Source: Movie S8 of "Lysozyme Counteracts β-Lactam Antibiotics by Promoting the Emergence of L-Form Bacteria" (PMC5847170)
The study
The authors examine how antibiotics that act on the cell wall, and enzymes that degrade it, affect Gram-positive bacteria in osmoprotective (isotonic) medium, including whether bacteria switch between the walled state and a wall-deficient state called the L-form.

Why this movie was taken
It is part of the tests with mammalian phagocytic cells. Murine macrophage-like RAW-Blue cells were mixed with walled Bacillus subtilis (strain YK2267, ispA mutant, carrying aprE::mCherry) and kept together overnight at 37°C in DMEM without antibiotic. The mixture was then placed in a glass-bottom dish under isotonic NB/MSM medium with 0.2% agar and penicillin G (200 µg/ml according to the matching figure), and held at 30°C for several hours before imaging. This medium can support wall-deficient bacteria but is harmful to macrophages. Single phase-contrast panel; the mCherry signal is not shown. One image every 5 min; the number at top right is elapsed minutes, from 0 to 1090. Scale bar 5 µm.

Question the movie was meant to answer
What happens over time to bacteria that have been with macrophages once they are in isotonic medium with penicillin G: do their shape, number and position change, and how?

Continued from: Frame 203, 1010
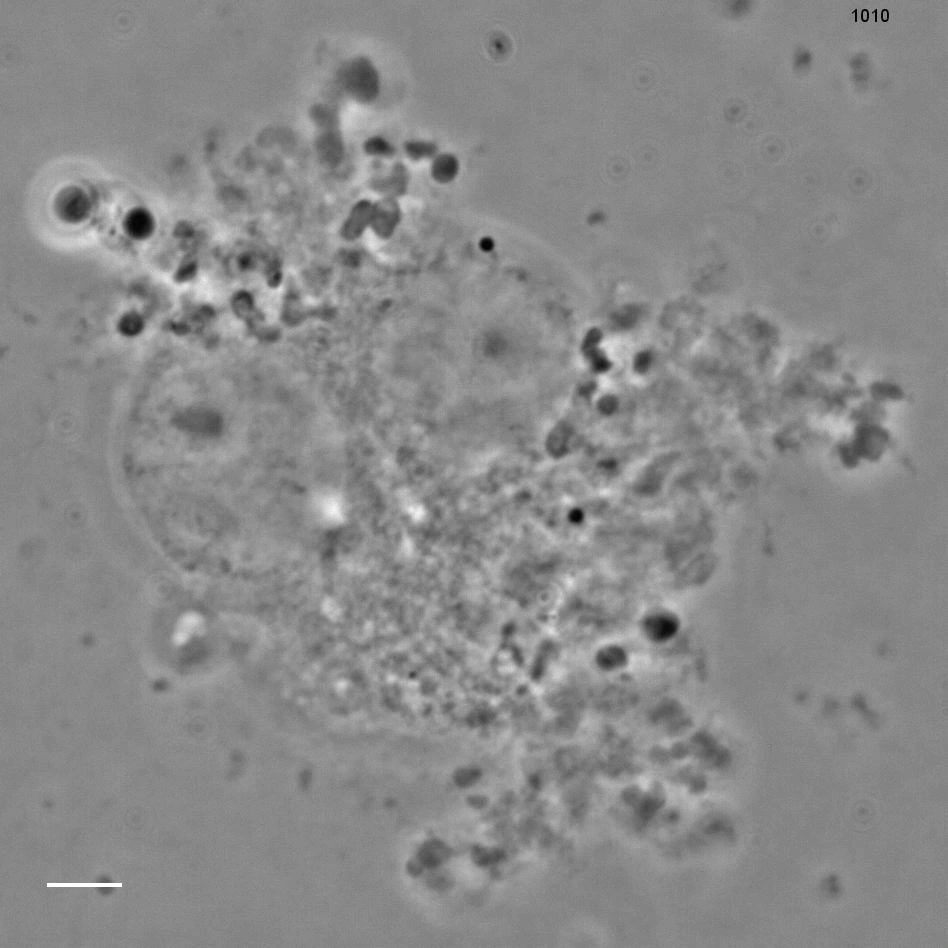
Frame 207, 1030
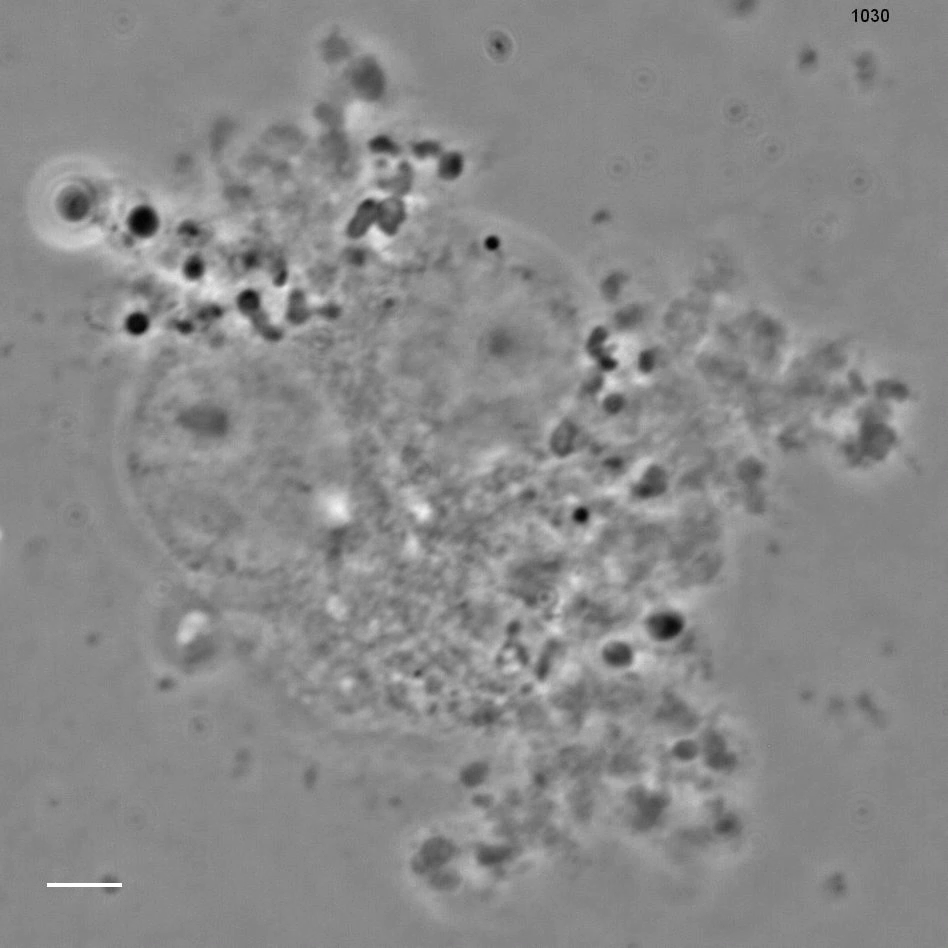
The L-forms keep shedding irregular shapes for round ones, again in quick steps. Between the two separated spheres and the macrophage, an oblong body stays oblong to 1025 min and is a dense sphere about 1.5 µm wide at 1030 min. A tether or contact probably let go, and membrane tension then made a wall-less cell spherical. A neighbouring sphere darkens at the same time and a faint thread appears beside it, perhaps a stretched membrane remnant.

New bodies emerge too. By 1030 min a lobe sits beyond the stalked L-form's round end, appearing within about 5 min, so extrusion or movement into focus is likelier than growth alone. Along the long L-form's side, a faint lobe present at 1020 min becomes a two-lobed body over 3 µm long by 1030 min, which fits continued extrusion. Beyond the rod, an oval sharpens by 1025 min.

The cell that shortened near the stalked L-form is again slightly elongated, so tilt may explain part of that change. The rod, the two separated spheres and the two very dark spheres remain unchanged.

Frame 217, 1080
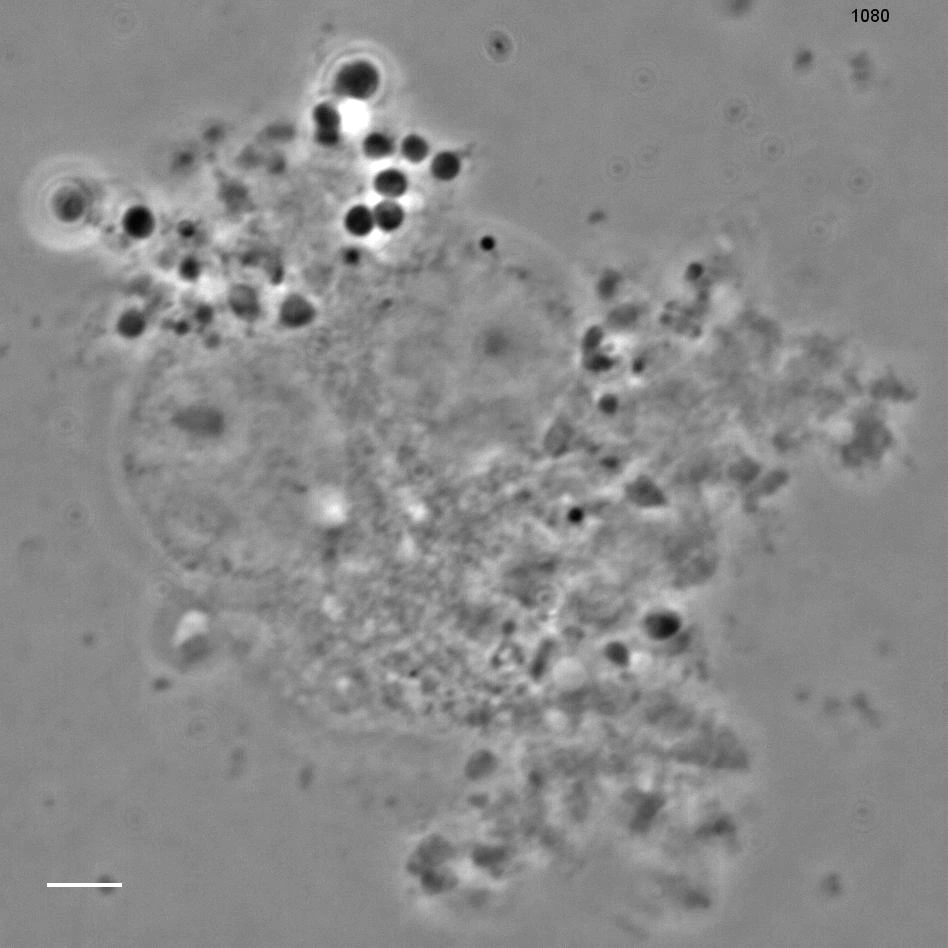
The L-forms round up almost in concert on the side opposite the rod, breaking a lobed mass into separate-looking spheres. Nearest the macrophage, two tailed bodies draw in their tails by 1040 min and become compact. Around the stalked L-form, several irregular lobes become dense and round between 1045 and 1060 min; its tip becomes a smooth sphere nearly 3 µm wide, and the lobe beyond it is gone by 1065 min, perhaps drawn in. An oblong cell there is still elongated at 1055 min and is a sphere of about 2 µm by 1065 min. Connecting necks probably broke, letting membrane tension round each wall-less piece; rounding thickens cells and so darkens them. The spheres then change little, so this is fast scission after slower growth.

The same tendency shows near the long L-form's base, where a vague ring of material resolves between 1040 and 1055 min into a cluster of beads about 1 µm wide. Other sites differ. Beyond the rod, ovals give way to broad, streaky grey bodies, through flattening or partial leakage. Near the dense sphere, a neighbouring cell shrinks beside newly visible pale vesicles, suggesting vesicle shedding or leakage. The rod, the two separated spheres and the two very dark spheres remain unchanged.

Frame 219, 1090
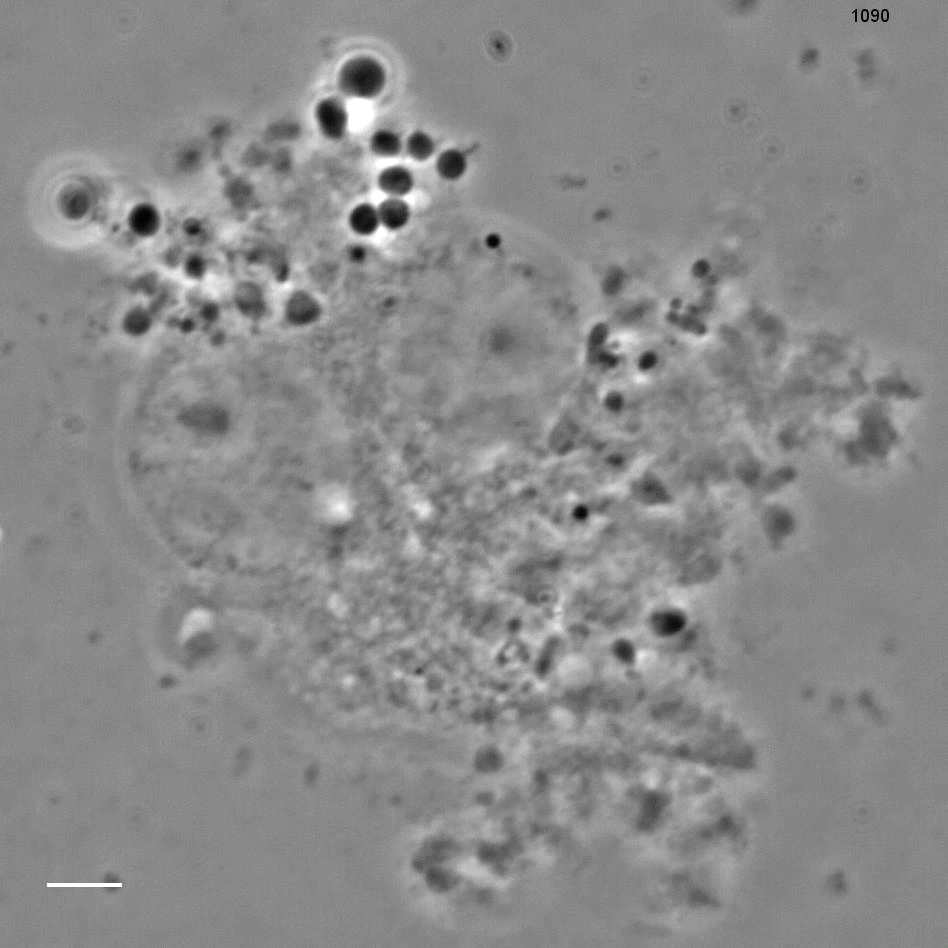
The L-forms are still remodelling as the recording ends. Beside the stalked L-form's terminal sphere, a two-lobed body loses its notch gradually and is a single oval by 1090 min. Its lobes probably still shared cytoplasm, so membrane tension could open the neck again; rotation could look similar. At the long L-form's base, a small bead becomes a dense oval over 1 µm long between 1085 and 1090 min while the adjoining body loses its dark lower lobe, which suggests transfer or pinching off. A grey body about 2 µm wide also appears along the margin toward the dense sphere, too fast for growth alone. The other spheres, two very dark spheres and the rod hold steady.

Over the movie, a few arrested bodies at a dead macrophage gave rise to dozens of irregular and round ones under penicillin, spreading outward. This fits L-form proliferation. Penicillin alone does not remove an existing wall, so something else must have breached it; that macrophage lysozyme did so is plausible, but this movie does not show it.

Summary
Macrophages kill engulfed bacteria partly with lysozyme, which cuts peptidoglycan. Bacteria that lose their wall can survive in isotonic medium and, as L-forms, grow by surplus membrane synthesis and irregular scission (PMC4244569), which penicillin does not block. Here the macrophage is an inert, probably dead, remnant from the start. For about 325 min its bacteria show no clear growth, and several bodies lose density. One sphere that lost over a third of its density near 80 min persists as a pale patch, rounds up, and fills in to a grey sphere nearly 3 µm wide by 465 min; from 490 to 605 min lobes extrude there and bodies multiply. An extruded cell rounds up between 535 and 540 min. Proliferation reaches the opposite side by 690 min. Tubes, bead chains and lobes then spread outward, and one bent cell breaks into two spheres and small beads between 775 and 780 min. Between 1040 and 1065 min many lobes on one side round into dense spheres.

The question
Partly answered. The bacteria go from a few arrested bodies at 0 min to dozens of pleomorphic ones by 1090 min, without recognisable growing rods; the one clear rod stays about 3 µm long, paling, throughout. Shape shifts from compact bodies to lobes, tubes and beads, and later to spheres. The growth front moves from the macrophage margin to about 17 µm beyond it. This strongly supports L-form proliferation under penicillin. A companion movie of bacteria with penicillin and lysozyme, without macrophages, shows rods giving way to the same lobed clusters by 145 min, so the forms here match wall loss by a hydrolase.

The movie does not show a walled rod becoming an L-form, whether the founders lay inside or on the macrophage, or that lysozyme removed their walls. Without mCherry, individual identities are also inferred, and this is only one macrophage.

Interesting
1. Revival is late and uneven: one site grows by 465-605 min, others later, and the rod never does. Founders may differ in wall damage or metabolic recovery, or some may be dead. I am confident of the delay, less of its cause. Track mCherry with a wall label and a viability dye from before transfer.

2. Rounding comes in jumps, often within one 5 min interval, and round cells seem to divide less. After 780 min the two separated spheres do not visibly divide; the smaller thickens until about 870 min, while the larger loses nearly a third of its projected area by 1090 min, through leakage or defocus. Near-concerted darkening also strikes patches of L-forms late in the companion movie, so it does not require a macrophage. Broken tethers, a local osmotic change or early death could cause it. Confidence is moderate to low; test with membrane dyes, z-stacks and controlled osmotic shifts.

3. One very dark margin sphere slowly lengthens from 1.4 to 1.9 µm while narrowing from 1.3 to about 0.9 µm, with almost no gain in projected area. It is probably an end-on, non-growing rod tipping over, later contacted by L-form material from a neighbour. Similar dark spheres, about 1.2 µm wide and unchanging, occur in the companion movie without macrophages, so those here may be inert bacteria rather than lipid droplets. Confidence is moderate; combine mCherry with lipid staining.

